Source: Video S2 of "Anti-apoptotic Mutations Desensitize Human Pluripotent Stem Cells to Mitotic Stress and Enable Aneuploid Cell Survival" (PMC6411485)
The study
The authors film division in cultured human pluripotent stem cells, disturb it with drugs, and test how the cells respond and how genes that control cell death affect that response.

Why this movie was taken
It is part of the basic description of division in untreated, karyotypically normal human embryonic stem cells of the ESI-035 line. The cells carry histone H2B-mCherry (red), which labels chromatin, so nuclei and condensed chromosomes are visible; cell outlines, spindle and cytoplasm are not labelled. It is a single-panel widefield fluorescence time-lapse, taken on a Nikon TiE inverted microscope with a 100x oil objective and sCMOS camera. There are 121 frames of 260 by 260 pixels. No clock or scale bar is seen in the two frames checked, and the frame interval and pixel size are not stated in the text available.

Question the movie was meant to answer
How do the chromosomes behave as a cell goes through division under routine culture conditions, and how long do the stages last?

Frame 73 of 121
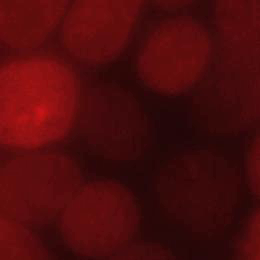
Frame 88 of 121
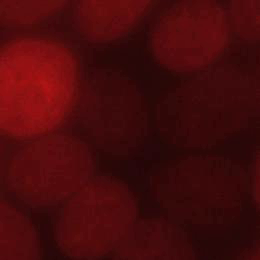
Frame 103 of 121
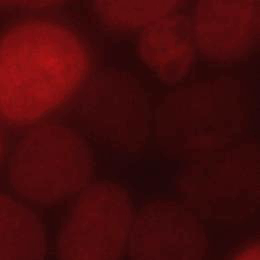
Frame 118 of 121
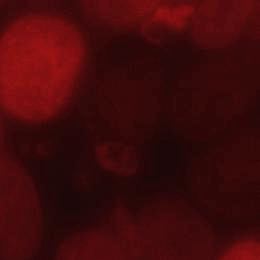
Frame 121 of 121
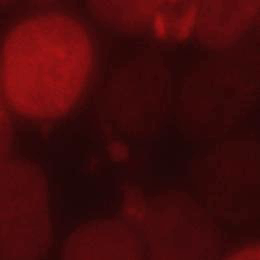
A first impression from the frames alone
The small condensing nucleus might be the followed upper daughter itself. The notes treat the condensing nucleus as a neighbour. On the sheets, one clear upper-daughter nucleus at frame 93 becomes two overlapping nuclei at frame 97, one toward the colony centre and one farther out. The inner one is at least as close to the frame 93 position, and it is the one that clumps by 103, looks hollow at 110 and forms two bright bars at 121. If it is the daughter, a cell that segregated its chromosomes without a visible micronucleus condensed about 60 frames after anaphase, too soon after division for a normal second mitosis and more consistent with post-mitotic death. Against this, it is clearly smaller than the daughter at 93, so rapid shrinkage or a tilt would be needed, and the notes traced the outer nucleus through the intermediate frames. The identity is ambiguous, not overturned.

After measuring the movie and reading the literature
The dying nucleus is probably not the daughter
In this one stem-cell movie, frame-by-frame tracking indicates that the small nucleus that clumps and brightens near the end came in from the top edge beside the newborn daughter nucleus, while the daughter was pushed aside and stayed smooth.

The question was whether the small nucleus condensing beside the upper daughter is the daughter itself, which would mean death of a human ES cell about 60 frames after anaphase. Some tests cannot be run: the newcomer has no history before frame 94, there is no depth information and no death marker. This is also one event in one movie.

The visible events are real. One nucleus at 93 is two at 97; the inner one clumps, becomes hollow and ends as two bright bars. Its texture rises from 0.04 to 0.29 while the outer nucleus stays at 0.03-0.09.

The frames that the first reader did not have remove most of the ambiguity. At 94 a separate nucleus with its own rounded edge comes down from the top border on the inner side, while the daughter, at full area, has moved outward. By 95 the inner site has emptied (85 to 57 grey levels); it refills in 96-98. In 95-96, where the bodies touch, the left edge moves inward at the upper level and outward at the lower level, as two bodies sliding past each other would do. The outer nucleus keeps the daughter's size and nearly its signal; the small one has about two thirds of each. A fixed-size template of the daughter fits the outer site better in 7 of 7 frames, and with shrinkage and rotation allowed still in 7 of 7, clearly at 94-95.

Some measurements do not help. From 98 the scale-free margin is small (0.01-0.09), the reverse template sends both nuclei back to the daughter with equal score, and optical flow is weak. I therefore leave 5% for the daughter being the small nucleus.

That the small nucleus is apoptotic is inferred. Its bright chromatin covers 412-874 px against 2538-4920 px in the mother at mitosis, but the border cuts it, and its bar of about 50 px and its sequence would also suit a small mitosis (about 20%). A second neighbour, beside the lower daughter, fragments from 105 onward.

Neither of the 2 daughters of this division is seen condensing by frame 121, given the identity above. Both are partly cut by the border at the end, so later or hidden change is untested. In mmc5 0 of 2 daughters condense.

Fig. 1, the figure for this experiment, scores mitotic defects and death during mitosis, and no later fate; the supplement's legends do not cover it. Death of normal hESC daughters hours after division is known (PMC4110749). The proposed identity is not supported, and what remains is two neighbours changing, at least one of them dying, which is ordinary in such cultures.

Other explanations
1. The small nucleus is the upper daughter (first reader). For: position at 97-98 if 94-96 are skipped; a shrunken, rotated daughter template fits it well at 98-99 (0.87, 0.83), and the reverse template does not exclude it. Against: a separate body enters on the inner side at 94; the daughter has left the site by 95; opposite edge movement at 95-96; it needs a reversal of about 45 px and a loss of about a third of area and integrated signal, and a newcomer that copies the daughter's size. The dim nucleus at the right border is fainter (41 above background) than the outer nucleus (47-51). About 5%.
2. The daughter split or budded into two. For: one becomes two. Against: the daughter keeps its area (3862 px) while the second body is already present at 94, and the sum exceeds the original signal by about 60%. About 1%.
3. The small nucleus is a neighbour in mitosis. For: clumps, ring, bar, two bars in about 18 frames resembles prophase to anaphase; bar length at 117-119 is 48-56 px, a fairly large fraction of the mother's plate of about 90 px. Against: bright area about a quarter of the mother's, ring remnant at 119, bars at 121 lie across the bar of 118. About 20% (a question separate from identity).
4. Focus or compression alone. Against: neighbours stay smooth in the same frames. Under 1%.

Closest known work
PMC4110749 (opened, passages) is the nearest: time-lapse of normal human ES cells in which daughters often die after division (both die in 62% of first divisions after plating; death at a median of 8 h). Same: spontaneous death in normal hESC and daughter fate. Differs: sparse replated cells, hours rather than about an hour; in the present movie the followed daughter is not the one condensing. Left as new: nothing.
PMC6411485 (source, opened): death during mitosis in the same line; daughters and neighbours afterwards not treated in the parts read.
PMC2713420 (opened): nuclear events in apoptosis, general mechanism. The ring-to-collapse staging of apoptotic nuclei is recalled knowledge; my searches returned no paper to test it against.

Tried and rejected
Optical flow: weak, back-tracking smears on the daughter's edge. Reverse template: non-discriminating. Threshold-watershed at 95-96: bodies merge, 4762 px at 95. Nearest-centroid chain for the lower daughter: failed, it jumped up to 62 px onto neighbours, replaced by local template tracking (minimum r 0.91) and a close view. First bright-area measure of the mother included neighbours, so it was repeated with a tighter box. Tests that cannot be run: tracing the entrant before 94 (off field), depth or z-stack, photoconversion of sisters, a death marker, uncompressed data.

